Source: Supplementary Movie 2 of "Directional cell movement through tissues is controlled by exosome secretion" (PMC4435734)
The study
The authors inject human HT1080 fibrosarcoma cells into the chorioallantoic membrane (CAM) of living chick embryos, image them there, and test what secretion from late endosomes/lysosomes does in cell movement. They knock down Rab27a (docking of multivesicular late endosomes at the plasma membrane) or Syt7 (fusion of late endosomes/lysosomes with it) by shRNA.

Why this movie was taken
To measure movement of single cells in living tissue. Cells express GFP (bright in greyscale) and were injected intravenously; imaging was done 1-3 days later with a x10 objective. Panels: top left, scrambled-shRNA control (Sc); bottom left, Syt7-KD; bottom right, Rab27a-KD; top right is empty. Coloured overlay lines are tracks of representative cells. Stated timing is one image per 15 min for 16 h, but the file has 43 frames, so the span shown is uncertain. No clock or scale bar is visible in the first and last frames. Movies 1 and 2 share one caption; the number follows file order.

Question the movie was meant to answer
How do control, Syt7-KD and Rab27a-KD cells move within the CAM, in path, distance and direction?

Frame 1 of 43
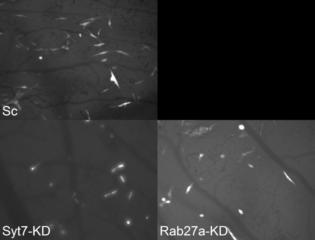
Human HT1080 fibrosarcoma cells have lodged in the chick chorioallantoic membrane, a living sheet of stroma and epithelium fed by a dense vascular bed. Cells injected into the blood typically arrest in small vessels, exit and crawl through the surrounding matrix. Crawling needs actin-driven protrusion, adhesion that grips the matrix, and release at the rear. Late endosomes could support this by secreting exosomes and other cargo that the cell then adheres to: Rab27a helps dock them at the plasma membrane, and Syt7, a calcium sensor, regulates their fusion. In Syt7-knockout fibroblasts lysosomes still fused, and released more completely (PMC439782), so losing Syt7 may distort release rather than simply stop it. Losing either protein tests whether this secretion sustains speed, a steady heading, or both.

GFP marks tumour cells in all three membranes, while blood-filled vessels appear as dark bands. Many control cells are spindle-shaped, as expected of polarised mesenchymal cells, and several lie roughly parallel to nearby vessels, perhaps guided by vessel walls or aligned matrix. Syt7-depleted cells include short rods and rounded cells; Rab27a-depleted cells range from compact to spindle-shaped, one stretched alongside a large vessel. Neither knockdown therefore abolishes elongation, though cell density and depth differ between fields. Some cells may still be inside capillaries, which would also impose a rod shape. No tracks are drawn yet, so shape here suggests polarity but cannot show motility.

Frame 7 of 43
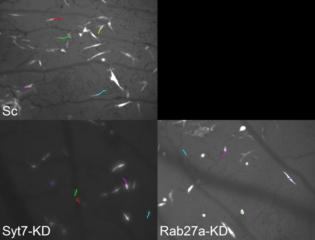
Control cells are already turning their elongated shape into directed travel. One moves along a vessel near the edge of the field, leaving an almost straight track, and another follows a nearby vessel on a gently bent path, so the front-rear axis is holding between steps. Movement varies, though: the largest control cell sends a long, thin process from one end while its body barely shifts, as if rear release lags behind protrusion.

The tracked Syt7-depleted cells also change shape, and a rounded one has stretched out, but their tracks are short and some bend sharply. In the Rab27a-depleted field, the spindle-shaped cell beside the vessel mostly shuttles within its own length, and several compact cells hardly move. Protrusion therefore persists in both knockdowns; stable adhesion or heading may be what is weakened, though tracks are few and some start later.

In the control, one round cell has stretched and given way to two short cells, probably by division. In the Syt7-depleted field, a bright compact cell has likewise become two: one half stays put and the other, not tracked, stretches away from it. That could be division or two overlapping cells parting. The broad, shifting shadows are probably out-of-plane vessels or embryo movement.

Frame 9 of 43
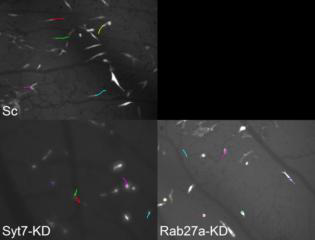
The control cells keep their headings. One cell adds another nearly straight stretch along its vessel-parallel path, while a second advances steadily on a gentle curve. Nearby, a round cell lengthens slightly and another forks at one end, as if testing competing protrusions before one adhesion site wins. The largest cell still barely shifts, so its rear probably remains anchored.

In the Syt7-depleted field, shape changes again outpace travel: a previously elongated cell shortens, and cells in the cluster beside one track become rounder while the tracks scarcely lengthen. Protrusions that retract before the body follows would fit weak adhesion, though tilting out of focus could also shorten cells. The Rab27a-depleted spindle cell slips slightly along its own axis, and several round neighbours stay put.

The broad dark band there vanishes while the fine vessels remain, supporting embryo or deeper-tissue movement; a similar shadow probably dims control GFP.

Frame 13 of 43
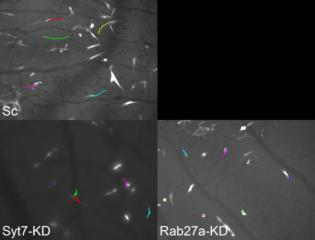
Control cells keep converting polarity into distance. The cell beside the fine vessel lengthens its nearly straight track and stays stretched along it, so new adhesions at its front are probably still matched by rear release. One of the two short cells that replaced the round one, untracked, crosses the dark vessel beside it and moves on at right angles to it, so control travel is not confined to vessel directions. The forked cell now keeps a single dominant arm and moves slightly along it, supporting the idea of competing protrusions. The largest cell draws in part of its long process without relocating, and the round cell that lengthened rounds up again, so control protrusions can fail too.

Both knockdowns still remodel. In the Syt7-depleted field, a small cell lengthens and another becomes rod-like, yet most tracks stay short, bent or folded back. The Rab27a-depleted spindle cell shortens markedly beside its vessel with little net travel. Nearby, one compact cell pushes a process across the large vessel's edge and two rounded cells become angular or elongated. Cytoskeletal activity therefore persists; adhesion or persistence may be limiting, although differences in local tissue remain possible.

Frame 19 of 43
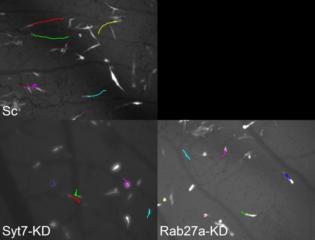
Control cells are still coupling front advance to rear release, now in several directions within one membrane. Two tracked cells near the fine vessels keep their headings and greatly extend gently curved paths, while another advances the opposite way, and the untracked cell that crossed the vessel continues across the field, well over a cell length farther. Shared tissue drift cannot explain that; local guidance plus each cell's own polarity probably can. Beside the lower vessel, an untracked cell's body moves ahead of a thin trailing tail, consistent with slow rear release. The largest cell narrows into a spindle with little displacement, and another tracked cell doubles back, so persistence is not universal in controls.

The Syt7-depleted cells are not all stationary. An untracked elongated cell draws in its rear and advances about its own length, holding one heading, and a tracked cell carries its path straight across a vessel. The other tracked cells mostly retrace or hold their short paths.

The Rab27a-depleted spindle cell stretches, then shortens farther along the vessel, again retracing its short range. A previously compact cell elongates and advances, showing that this knockdown still permits some directed movement; frequency or persistence may be what falls.

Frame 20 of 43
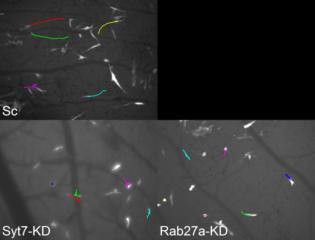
The cells make only small adjustments in this single step, and the large change in the Syt7-depleted field is in the light reaching the tissue. Its background brightens and a branching vessel network becomes distinct, because blood absorbs the added light, while the cells stay almost where they were, equally sharp, and their GFP does not rise above that background. This is therefore not a rise in GFP, a burst of migration or a clear shift in depth. The clearer view shows two tracked cells with short, crossing paths beside or over a vessel. Having a vessel nearby is therefore not enough for long travel here, although their depth relative to it is unknown. Another tracked cell there shifts slightly off the end of its folded path.

In the control, two vessel-parallel tracks lengthen only slightly, while the largest cell bulges at one side without relocating, perhaps starting a competing protrusion. The Rab27a-depleted spindle cell beside the large vessel changes shape at nearly the same spot, and the cell that had advanced earlier now holds its position.

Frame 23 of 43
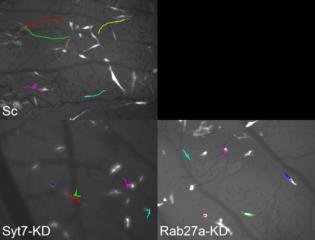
Control cells keep choosing and holding a direction, and two of them now meet. The cell on the lower of the two paths near the fine vessels turns at its front and advances until its track reaches the end of its neighbour's. They could be following the same matrix or vessel cue, or attracted to each other; two tracks cannot decide. A third extends its path the opposite way, and the cell that doubled back shifts beyond its tangled track. The untracked cell that crossed a vessel earlier keeps going at right angles to it, so not every control cell uses a vessel as its guide. The largest cell loses its side bulge and returns to a smooth spindle, so that competing protrusion failed.

In the Syt7-depleted field, one tracked cell shifts slightly and another's path hooks, adding little distance. A bright oval cell becomes faintly two-lobed, perhaps reshaping or dividing.

Among Rab27a-depleted cells, the spindle cell lengthens along its vessel, the previously advancing cell draws back over its path, and a branched cell becomes compact.

The Syt7-field brightening reversed at once, as a passing change in light would.

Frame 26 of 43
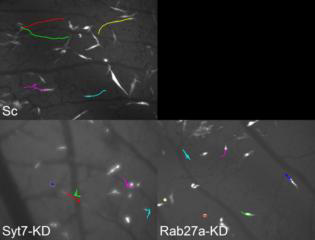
Control cells keep their headings, though travel slows in some. The cell heading away from the converged pair lengthens its track along the same gentle path, while that pair adds only a little past their meeting point, side by side without visibly merging or rebounding. The formerly doubling-back cell stretches into a thin spindle and slips on in its recent direction, so persistence can return after hesitation. The largest cell extends its lower tip until it nearly touches a neighbour, but its body stays anchored.

The Syt7-depleted two-lobed cell narrows into a rod without separating, which favours reshaping over division so far. Two cells near it become more compact, and tracks hardly lengthen.

In the Rab27a-depleted field, one compact cell curls into a crescent beside a vessel, and the spindle cell lengthens along its vessel. Most others remodel in place, so shape change and travel stay uncoupled, perhaps because new protrusions fail to gain lasting grip.

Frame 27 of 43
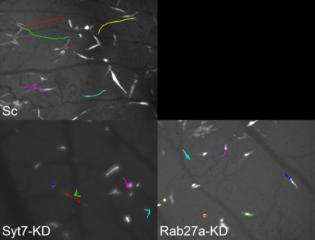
Over this single step the control cells mostly reshape, and only one adds clear distance. Of the converged pair, one cell pushes its track past the meeting point while the other's path hardly grows. They therefore do not appear to be locked together, which slightly favours a shared guidance cue over mutual adhesion. Near the centre, one spindle extends thin processes at both ends. A bright cell nearby rounds up, probably by retracting its protrusions, though rounding before division could look the same. The largest cell withdraws its lower tip from its neighbour without moving its body, so that near-contact did not anchor it.

The Syt7-depleted rod becomes evenly bright along its length, further weakening the case for division, and the tracks there hardly change. Its background dims again while the cells stay in place and similarly sharp, as expected if the light on the tissue changed. In the Rab27a-depleted field, the crescent cell uncurls into a compact, pointed shape beside its vessel without travelling, and the tracked cells hold position.

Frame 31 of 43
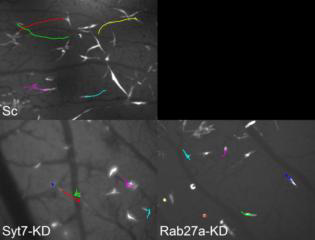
Control cells divide, turn and explore more than they travel, while one Syt7-depleted cell makes a clear directed advance. In the control, the converged pair has crossed over and is parting on separate headings, each slowly, so their contact neither joined them nor turned them back. The cell that had travelled the opposite way bends its path at the tip and pushes a thin process in the new direction. The rounded central cell lengthens, becomes two-lobed and now shows two bodies end to end, so it has probably divided. A nearby spindle forks at one end, and the largest cell re-extends its tip to its neighbour while its body barely shifts.

The Syt7-depleted cell that had crossed the vessel lengthens its track on the same heading, so Syt7 loss does not abolish persistent steps. The untracked cell that has advanced steadily there reaches the edge of the vertical vessel. Nearby, the rod pinches into two lobes, then draws into a single compact teardrop, again favouring reshaping over division, while a rounded cell stretches out.

The Rab27a-depleted former crescent curls up again and rounds beside its vessel, its outline active but its position held. One tracked cell stretches thinly, yet tracks there barely grow.

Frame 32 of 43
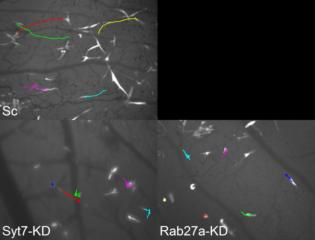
Over this single step the cells mainly test protrusions, and no tracked body clearly relocates. Among control cells, the one that bent its path extends its thin process farther along the new heading, and the crossed pair stay apart, each barely moving. The forked spindle draws its arms into a more compact, angular head while keeping its long process, as if neither arm had won. A cell beside the lower vessel lengthens toward the largest cell's tip, and that cell's body holds. One branched control cell now has two bright spots where it had one; dividing daughters, overlapping cells or a thickened cell body could all explain this.

The Syt7-depleted teardrop stretches back into a lobed rod, again reversing its shape without travel. The untracked cell at the vertical vessel's edge elongates toward the vessel and dims, as if starting to pass under or out of focus. One Rab27a-depleted cell near the large vessel extends thin processes from both ends while its body stays put, so it can still protrude, but opposed pulls would produce no net movement.

The broad control shadow lifts and reveals fine vessels, while those in the Syt7-depleted field fade, so dimmer or shorter cells there may partly reflect focus.

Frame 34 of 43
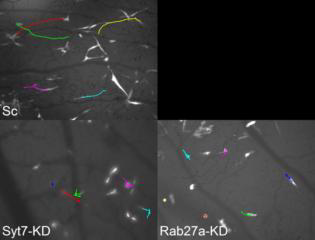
Some control cells advance again, while most others keep redirecting protrusions in place. The cell that bent its path follows its process, so its track gains about half a cell length on the new heading. Near the lower vessel, a tracked cell that had paused pushes a thin process well beyond its track, with the body only starting to follow. The largest cell's rear begins to draw in behind its long tip. One small control cell draws in its long axis, then re-extends roughly at right angles to it, now parallel to the fine vessels, so its polarity reset without displacement.

In the Syt7-depleted field, the untracked traveller moves over or beneath the vertical vessel, shrinking to a faint spot, probably because blood absorbs its light. The formerly round cell that had stretched bends, then resolves into two bright bodies. It rounded up before stretching, which makes division plausible, but its neighbour has pinched and rejoined before. That neighbour now also shows two well-defined lobes, so my reshaping reading is less secure; two touching cells could explain it.

Among Rab27a-depleted cells, the crescent fills into a compact oval in place, and one tracked cell extends a thin side process. Neither gains distance, so protrusion again occurs without productive traction.

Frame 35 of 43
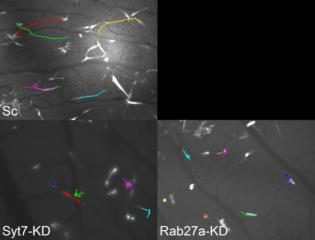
Most cells remodel without travelling, and no drawn track clearly lengthens, but one untracked Syt7-depleted cell keeps crossing the vertical vessel, stretched along its heading. It shows that sustained travel survives Syt7 depletion in at least one cell. Among control cells, the thin processes that meet in a closed loop near the field's centre persist, while the loop's upper tip shortens slightly. Whether this is one branched cell or several touching cells is unclear, but arms pulling in different directions would help hold it in place. The diffuse glow around it also brightens the cell-free tissue, so it does not report more GFP. The largest cell's rear draws in a little more.

In the Syt7-depleted field, a thin, curved bridge now visibly joins the two lobes of the dividing-or-reshaping cell. This favours one stretched cell, though daughters still linked late in division could look similar. The nearby pair of bright bodies draws closer together, leaving completed division unproven.

The Rab27a-depleted spindle shortens beside its vessel, and a tracked neighbour keeps its thin side process, now more distinct, with its body in place. Both fit protrusion and retraction continuing without lasting traction.

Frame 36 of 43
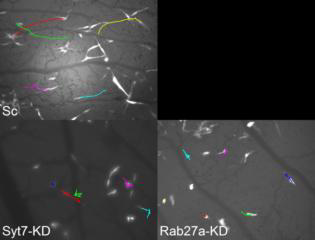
The cells still remodel, and no drawn track gains clear length, though two bodies shift. Near the lower vessel, a tracked control cell's body begins to catch up with the process it sent ahead, so front and rear are coupling again. The largest cell's rear keeps drawing in toward its long tip, a slow slip rather than a firm hold. Beside one short control track, an untracked cell draws in its long, thin process and becomes a compact oval, showing that control protrusions can also retract without carrying the body forward. The closed loop of processes persists with a thin upper tip. The moving glow now reveals fine capillaries, so the sharper control processes may partly reflect better focus or illumination.

In the Syt7-depleted field, the untracked traveller moves on across the vessel toward its far edge. The two lobes nearby blend into a more continuous curved rod with a thicker bridge. That strengthens the case for one reshaping cell over late division, though overlapping cells remain possible. The nearby pair of bright bodies also stays closely apposed, without separating as daughters might.

One Rab27a-depleted cell stretches into a bent, branched form with its body nearly in place. Protrusive machinery thus remains active there, while the tracked cells hold position.

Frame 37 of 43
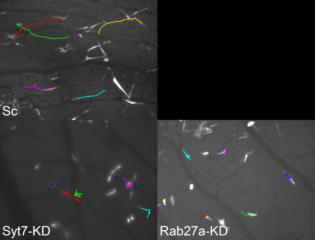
The cells keep trading one protrusion for another, and none of the three membranes shows a large advance in this step. In the Rab27a-depleted field, a tracked cell that was nearly round pushes a process toward a bright neighbour beside the large vessel, while its body stays at its track. The cell that had branched draws its side arm back into a bent rod. Extension and retraction thus both continue, but neither has yet relocated the cell.

The untracked Syt7-depleted traveller reaches the far side of the vertical vessel and brightens as it emerges, as expected if blood had been absorbing its light. The curved rod straightens and becomes almost continuous, again favouring one reshaping cell. The nearby pair of bright bodies tilts and shows a clearer gap, which keeps division possible, though they remain adjacent.

In the control, the glow disappears and cells and tissue dim together, so this is not GFP loss. The loop now seems open on one side, hinting that separate arms merely touched there, though dimming could hide a thin link. One vessel-parallel cell may creep slightly farther along its heading, and the largest cell's rear draws in slightly more.

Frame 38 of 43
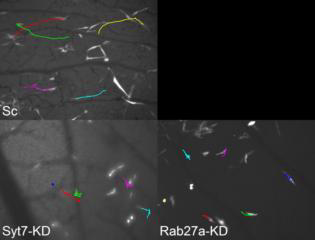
In the Rab27a-depleted field, one cell finally turns a protrusion into a short advance. The tracked cell that had reached toward its bright neighbour now shifts its body along that process, and its track lengthens behind it. Front grip and rear release can therefore still couple without normal Rab27a levels, although the step is small. Another tracked cell there draws in its long axis and rounds up in place, while an untracked compact cell gains a waist between two lobes. That could be early separation of daughters or simple reshaping.

The Syt7-depleted paired bodies remain distinct but adjacent, so division is still unproven, and tracks there hardly change. Tissue brightens in that field and dims in the Rab27a-depleted one, so cell brightness is not a guide to GFP level.

Among controls, the loop's open side looks closed again, making dimming the likelier cause of the gap. Near the lower vessels, an untracked spindle rounds up into a compact ball, either retracting or preparing to divide. One tracked cell shortens, and the largest holds its position.

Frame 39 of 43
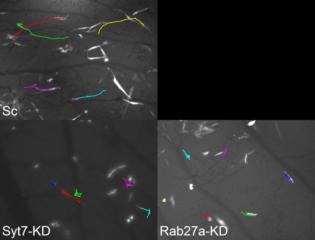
The cells go on reshaping while net travel stays near zero, and the Rab27a-depleted cell's short advance does not continue. That cell draws in its process and becomes a small round body beside its bright neighbour, adding no clear distance, so any grip that carried it forward was probably brief. Another tracked cell there stretches into a straight rod extending away from its track, but one step cannot separate protrusion from travel. The waisted cell looks more compact again, which favours reshaping over division.

In the Syt7-depleted field, a rod-like cell between vessels shortens into a compact body and a tracked cell in the cluster rounds up, while the curved rod remains continuous. Dimming there may hide thin processes, and the paired bodies stay adjacent.

Among controls, a tracked cell near the lower vessel stretches thinly along its recent heading, barely advancing. A hooked cell near the field's edge now has a rounded body with thin processes at opposite ends. The largest cell stays anchored.

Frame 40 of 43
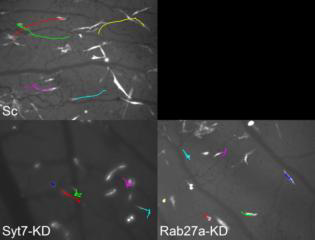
The control cells mostly rearrange their contacts, with little distance gained, and the loop near the field's centre opens. Its lower arm draws back into a shorter, thicker, blunt body, while its upper arm extends beyond the former corner, breaking the thin link between them. The surrounding tissue is brighter now, so dimming cannot explain this gap: the arms behave like separate processes or touching cells, and my earlier preference for dimming at the first gap is less secure. Beside the lower vessels, the tracked cell that had stretched ahead loses its thin tip and its track does not clearly lengthen, so that tip probably lost its grip while the body kept its place. The tracked cell opposite it edges slightly farther along its own heading. The largest cell holds its position.

The Syt7-depleted curved rod remains continuous, and its paired bodies still do not separate. The untracked cell that crossed the vessel there advances a little along its far side. In the Rab27a-depleted field, the waisted cell becomes unevenly lobed again, and the cell that briefly advanced turns from round to angular beside its neighbour. Neither travels, so remodelling continues there without displacement.

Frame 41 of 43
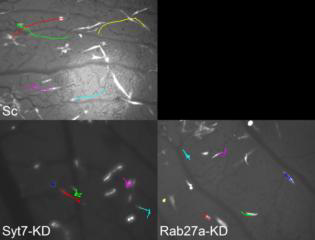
The cells keep cycling between stretching and contracting, and no track clearly lengthens. In the Rab27a-depleted field, the cell that briefly advanced rounds up and slips back over its own track, supporting the idea that its grip was short-lived. Another tracked cell there draws out a longer, thinner process toward its track, and the waisted cell stretches into a tapered spindle beside the vessel without separating, again favouring reshaping over division.

The Syt7-depleted rod straightens and narrows into two lobes joined by a thin bridge, while the nearby paired bodies merge into a more continuous outline. Such reversals make completed division less likely in either, although touching cells remain possible. The untracked cell beyond the vertical vessel stretches and edges on along it.

Among controls, an untracked cell that had slid over the starting end of the upper vessel-parallel track rounds into a compact body; the cell that made that track is far away at its other end. The loop stays open, its lower arm now forked at the tip. The returning glow reveals capillaries and brightens cell-free tissue, so it does not report GFP.

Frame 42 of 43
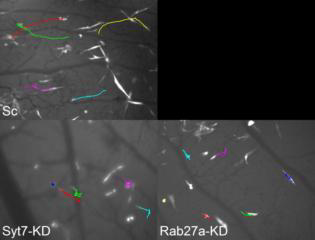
One Rab27a-depleted cell appears to complete a short crawling step, and a control cell advances too. The tracked Rab27a-depleted cell that had drawn out a long, thin process now pulls in the end nearer its track, concentrates its body at the far end, and its track lengthens behind it. Rear retraction has probably followed a front that held, so productive traction remains possible with reduced Rab27a, though in small steps. The cell that stepped earlier continues to slip back toward its starting point. An untracked crescent-shaped cell nearby branches, extending arms without moving its body.

In the Syt7-depleted field, the rod's thin bridge fills in again, which further supports one reshaping cell. Tracks there do not lengthen, but the untracked cell that crossed the vessel moves on along its far side. Tissue brightens around these cells, so their clearer outlines do not mean more GFP.

Among controls, the cell that bent its long arched path fills the thin process it had sent ahead, and its track lengthens on the new heading. The compact cell over the start of the upper vessel-parallel track now shows two bright ends; it has either divided or respread, and the drawn track hides its middle. The open loop persists as the glow fades: its upper arm extends a finer tip and its lower arm stays forked. The largest cell holds.

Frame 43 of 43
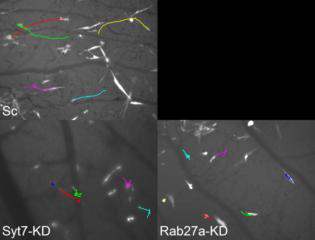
The control cells end by remodelling contacts and dividing rather than travelling. Near the field's centre, the upper arm shortens and a thin process again links it to the lower arm, so the opening was a temporary loss of contact. A spindle beside the longest arched track contracts into a round body, while a cell near the lower vessels that had stayed round for several frames becomes two-lobed, so it is probably dividing.

In the Syt7-depleted field, a round tracked cell puts out several short processes, and the untracked traveller is now well past the vertical vessel. The Rab27a-depleted cell that had just stepped shortens and bends without going farther, its branched neighbour becomes more compact, and the cell that stepped earlier is back almost where it began.

By the end, several control tracks are long and smoothly curved, running in different directions, with net travel of about three to five cell lengths; knockdown tracks are mostly short, folded or clustered, at most about two. Yet the untracked Syt7-depleted cell has covered three to four, within the control range. Shape change survives both depletions, and sustained displacement seems rarer rather than lost. That fits late-endosome secretion stabilising adhesion and heading, though the tracks are a selection, show neither secretion nor adhesion, and local tissue may contribute.

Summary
HT1080 cells crawl through the CAM by extending actin-driven protrusions, gripping matrix and releasing the rear. Rab27a and Syt7 act in late-endosome docking and fusion, which may deliver exosomes or other cargo that strengthens grip. Times are approximate: 43 frames span 10.5 h at the stated interval, or about 23 min each if they cover 16 h.

Control cells polarised early, and by frame 20 (about 5 or 7 h) several had laid down smooth paths along or near vessels, in opposite directions. Two paths met around frame 23, then crossed and parted. An untracked cell, probably a daughter of an early division, travelled across the vessels until it left the field (frames 9-31). Travel slowed after about frame 26 but did not stop: one cell turned at frame 31 and advanced again by frames 33 and 42, and another moved about a cell length between frames 32 and 40. One large cell held its place until about frame 32, then slowly drew in its rear. At least two more control cells probably divided (frames 27-31 and 38-43).

Cells of both knockdowns kept stretching, branching and rounding, mostly beside short, folded tracks. There were exceptions. An untracked Syt7-depleted cell advanced throughout, dimmed as it crossed a large vessel (frames 31-37) and continued beyond it; a tracked one held a straight heading until about frame 31. A Rab27a-depleted cell advanced about a cell length by frame 20, and others stepped at frames 38 and 42, the first almost fully reversed by the end.

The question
Tracked control cells had the longest, most persistent paths, about three to five cell lengths net and gently curved; their headings differed, so they shared no single direction. One wandered before advancing. Tracked Syt7-depleted cells mostly retraced small areas or turned sharply, with one moderately directed path of about two lengths. Tracked Rab27a-depleted cells held position, shuttled or moved about one length.

The movie answers partly. Frames 20, 32 and 43 show the contrast in tracked cells. The untracked Syt7-depleted traveller, three to four lengths net, shows that the drawn tracks do not represent every cell, so persistent travel looks rarer rather than abolished. The movie gives no absolute speed and cannot rank the knockdowns, because there is one field each, few selected tracks, some starting late, and uncertain timing. Secretion itself is not visible.

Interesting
First, control cells travel opposite ways along nearby vessel-parallel paths, while another crosses the vessels. This suggests a two-way guide, such as aligned collagen or vessel walls, that cells may use or ignore. I am moderately confident; vessel and second-harmonic collagen imaging in three dimensions, with track angles compared against fibre angles, would test it.

Second, one Syt7-depleted cell travels as far as some controls. It may retain Syt7, secrete by another route, or find matrix that needs no extra cargo. The motion is clear, but the cause is unknown; measuring Syt7 in each tracked cell would separate these.

Third, one Rab27a-depleted spindle shuttles beside a vessel within about its own length, mostly before frame 20, then reshapes almost in place. Weak front adhesion, unstable polarity or confinement in a capillary could explain it. Labelled vessel lumen, adhesion reporters and Rab27a rescue would help.

Fourth, control processes meet tip to tip in a loop beside the largest cell (frames 32-43); one link breaks at frame 40 and re-forms by frame 43. Contacts might hold cells in place, but overlap is possible, so confidence is low. Two-colour mixtures and laser cutting of a link would test it.

